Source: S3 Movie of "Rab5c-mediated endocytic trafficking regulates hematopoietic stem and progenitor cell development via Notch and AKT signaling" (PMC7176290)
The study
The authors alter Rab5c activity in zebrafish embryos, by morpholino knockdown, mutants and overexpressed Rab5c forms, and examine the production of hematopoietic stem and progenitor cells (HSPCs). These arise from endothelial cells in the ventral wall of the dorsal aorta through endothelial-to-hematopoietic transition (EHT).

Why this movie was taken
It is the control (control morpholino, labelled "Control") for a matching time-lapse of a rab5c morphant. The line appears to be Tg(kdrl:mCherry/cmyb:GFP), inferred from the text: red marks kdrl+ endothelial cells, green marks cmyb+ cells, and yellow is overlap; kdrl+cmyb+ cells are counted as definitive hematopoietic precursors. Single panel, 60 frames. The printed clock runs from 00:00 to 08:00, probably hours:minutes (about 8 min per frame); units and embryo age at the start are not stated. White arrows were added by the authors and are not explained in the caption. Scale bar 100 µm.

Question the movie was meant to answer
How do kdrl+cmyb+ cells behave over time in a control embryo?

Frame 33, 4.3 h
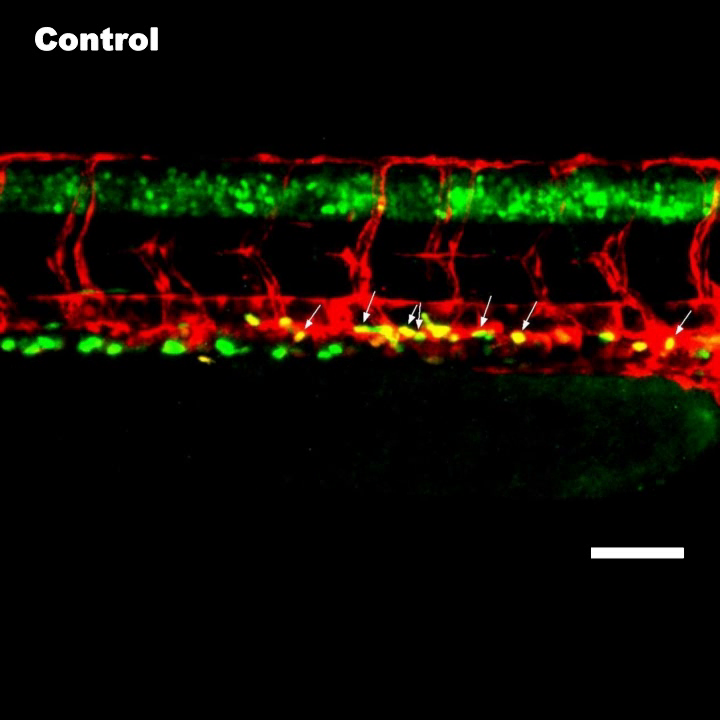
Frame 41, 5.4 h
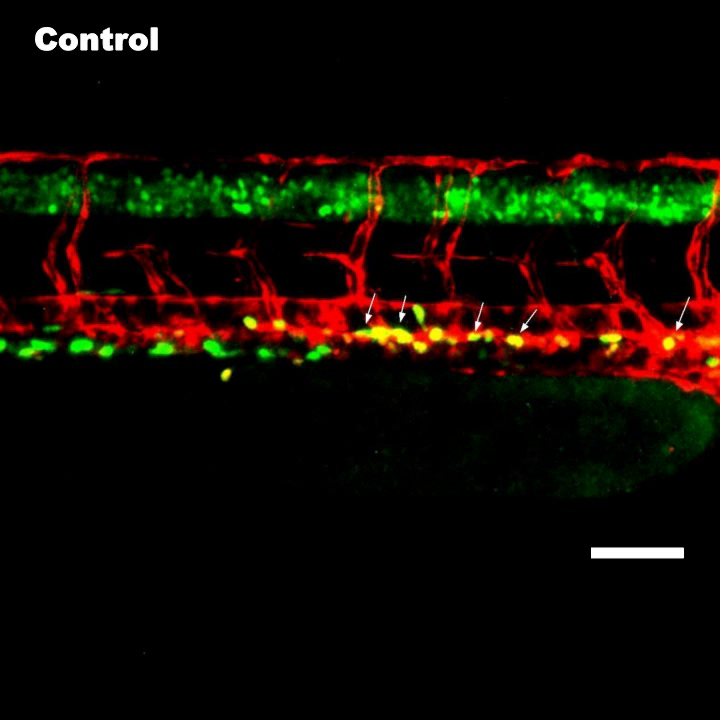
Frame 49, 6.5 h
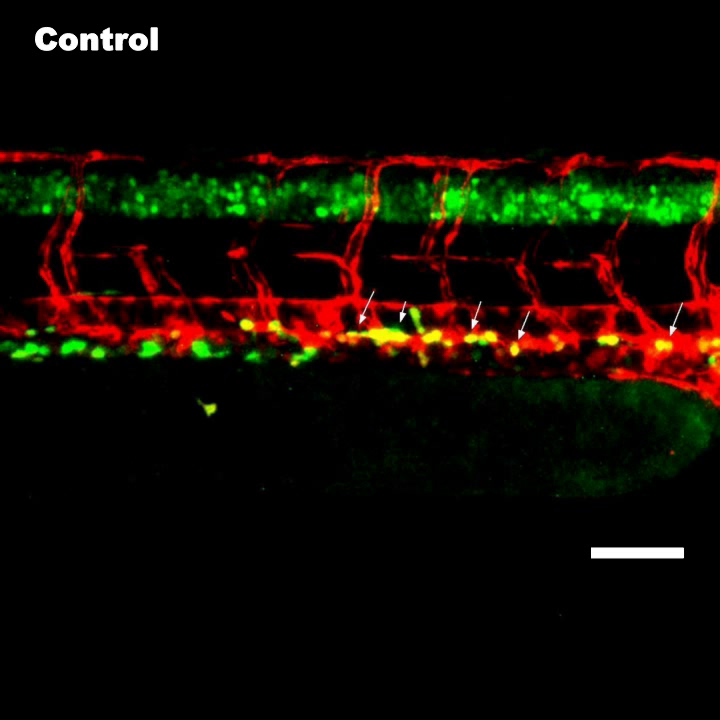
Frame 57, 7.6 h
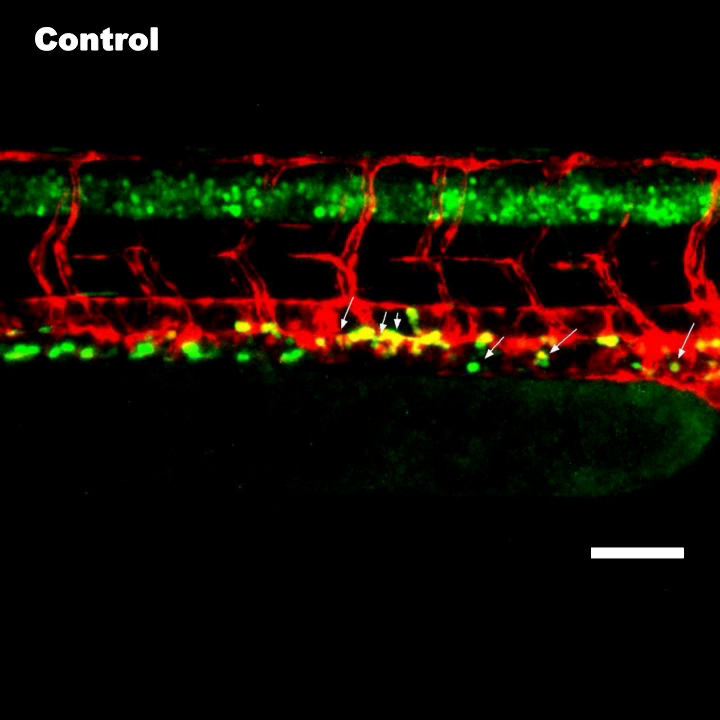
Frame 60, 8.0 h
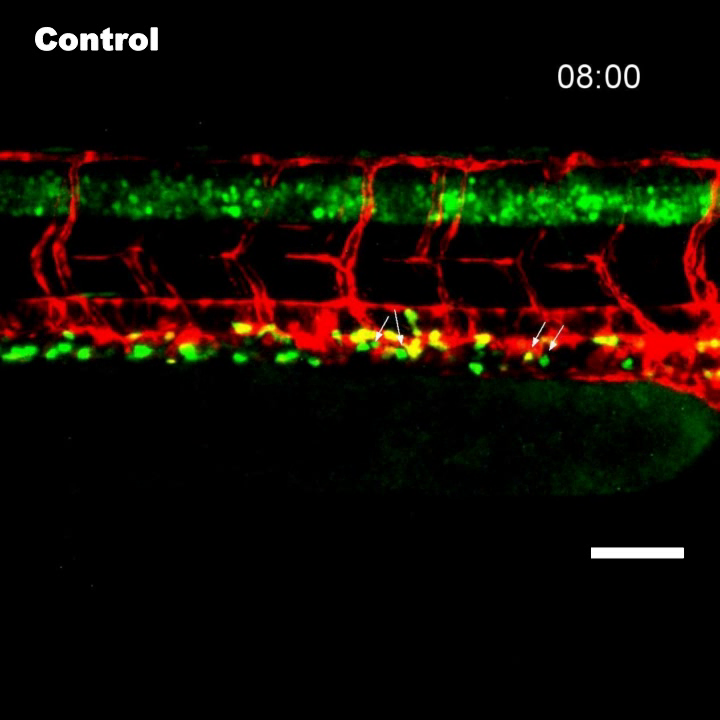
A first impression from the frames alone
A stalked GFP+ cell stands on the lumen side of the aortic floor for hours. Seen: a GFP+ process grows dorsally from the cluster at 3.8 h, becomes a cell body by about 5.0 h, and keeps a stalk to the floor through 8.0 h while looking poorer in mCherry than the cluster. Known: zebrafish EHT typically exits ventrally, whereas intra-aortic clusters in mammals and birds project into the lumen. Inference: this could be a tethered cell in the lumen, an inverted or stalled EHT, or a cell on the side wall. Staying put in flow implies firm attachment or a position outside the lumen.

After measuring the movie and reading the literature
A blood-forming cell stretched up the aorta's side
In one control zebrafish embryo, one cell carrying both vessel and blood-stem-cell reporters left the cluster on the aortic floor, stretched up to about the level of the aortic roof and stayed there on a thin stalk for three hours; whether it lay on the vessel's side wall (more likely) or stood in the blood stream cannot be seen in these images.

What cannot be settled comes first: the movie gives no depth, so whether this cell is in the lumen, in the side wall or outside it is untested. The case is one cell in one control embryo; the one comparable movie, a rab5c morphant, has none.

The observation itself holds. At 3.8 h a kdrl+cmyb+ cell in the floor cluster sends up a short finger. Between frames 35 and 39 this becomes a cell body, parts from its right-hand neighbour and reaches roof level. It stays to the end as a 9-13 µm head on a thin stalk, visible in the upper aortic band in every frame from 36 to 60. After drift correction it does not move along the aorta, although its tip sinks about 5 pixels at frames 43-46. It holds less mCherry than the cluster but more than most GFP-only cells. The stalk's GFP is thin at frames 38-42, so unbroken tethering is probable only.

My preferred reading, at about 55%, is a floor-cluster cell stretched up the side wall. It spans floor to roof, holds its axial position, and an earlier, redder cell at the same site rose to or above the roof line and was lower again by the next frames, which shows that cells can cross this view outside the lumen. A pre-existing step in wall mCherry near its position first looked like strong support; frame by frame it is broad and unstable, so I count it as weak. Against the wall are the dark lumen beside it, the foot on the floor, the tip stopping just below the roof line, and red that fell on its right after it grew.

A crawling leukocyte is a live rival, about 20%: in the morphant a GFP-rich, mCherry-poor cell climbs to roof level and is there for the last two hours or so, though it moves along and changes shape. A cell tethered in the lumen remains possible at about 14-15%.

The paper does not report it; Figs 2F and 6D count floor cells and S2H shows the morphant. The nearest paper opened describes EHT cells with long membrane extensions and a transient foot, and lumen-protruding cells when the heart does not beat; another counts emerging cells on the lateral sides. What is left as new is one long-lived stalked shape. Its cause and fate are untested; transverse reslices of the original stack would decide.

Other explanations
Crawling perivascular leukocyte or macrophage, possibly with engulfed mCherry (about 20%). For: a yellow amoeboid cell wanders over the yolk in S3, and 1 GFP+ cell in S4 rises from floor to roof level by f46-50 and is still at that level at f60, also GFP-rich and mCherry-poor. Against: the S4 cell moves along and changes shape; this one keeps place and shape for 3 h.
Tethered cell in the lumen, or inverted/stalled EHT (about 15%). For: starts at the hemogenic floor, points dorsally, foot persists, dark lumen beside it, stops below the roof. Against: no axial displacement; inward protrusion is reported without heartbeat, and flow was not shown here. In S4, slender green streaks in the aortic band at sampled f12 and f36 are absent from the next sampled frames, fitting free cells being brief, but this does not bear on tethered ones.
Transluminal endothelial pillar (about 5%). For: red strut looks continuous with roof and floor. Against: its high cmyb:GFP.
Chance overlap with a more lateral cell (about 5%). Against: grows from the cluster over 8 frames.
Cell division as the origin of the cell is compatible with several of these and is unresolved because the cluster is saturated.

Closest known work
Nearest: PMC6105311 (passages opened). Same: zebrafish EHT cells extend large membrane protrusions hours before exit and end on a transient narrow foot; in embryos without heartbeat, ovoid floor cells protrude into the lumen. Differs: normal exit is sub-aortic and the foot transient.
PMC11136496 (passages opened): emerging polarised cells also counted on lateral aortic sides (about 4% in controls); not stalked columns.
PMC9524573 (passages opened): macrophages contact HSPCs and take up their fluorescent material, supporting the leukocyte rival.
PMC13020419 (passages opened): sclerotome cells enter the aortic lumen and become HSPCs; entry is from outside.
PMC10495111 (passages opened): somite-derived cells seen in the roof on the way to the floor; no blood potential.
PMC8085226 (passage opened): with flow inhibited or mechanosensing abnormal, cells also extrude inward.
Left as new: only one case of a floor-cluster kdrl+cmyb+ cell holding a floor-to-roof stalked shape for 3 h, which I did not find in the passages read.

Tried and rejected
Drift (about 10 px left, 2 px vertical after f29): corrected. Repeated frames: none. Arrows: masked.
Same cell as the f2-10 excursion: rejected; that cell has R/G 1.2-1.5 and no dorsal projection is seen in f14-28.
mCherry-negative: rejected; red 96-180 in the strut against 1-8 just left of it.
Boundary test as firm evidence for the wall: downgraded after the frame-by-frame check.
First S4 aortic montage cropped below the aorta; redone in a check.
S4 as negative control: weak, one embryo with very few double-positive cells.

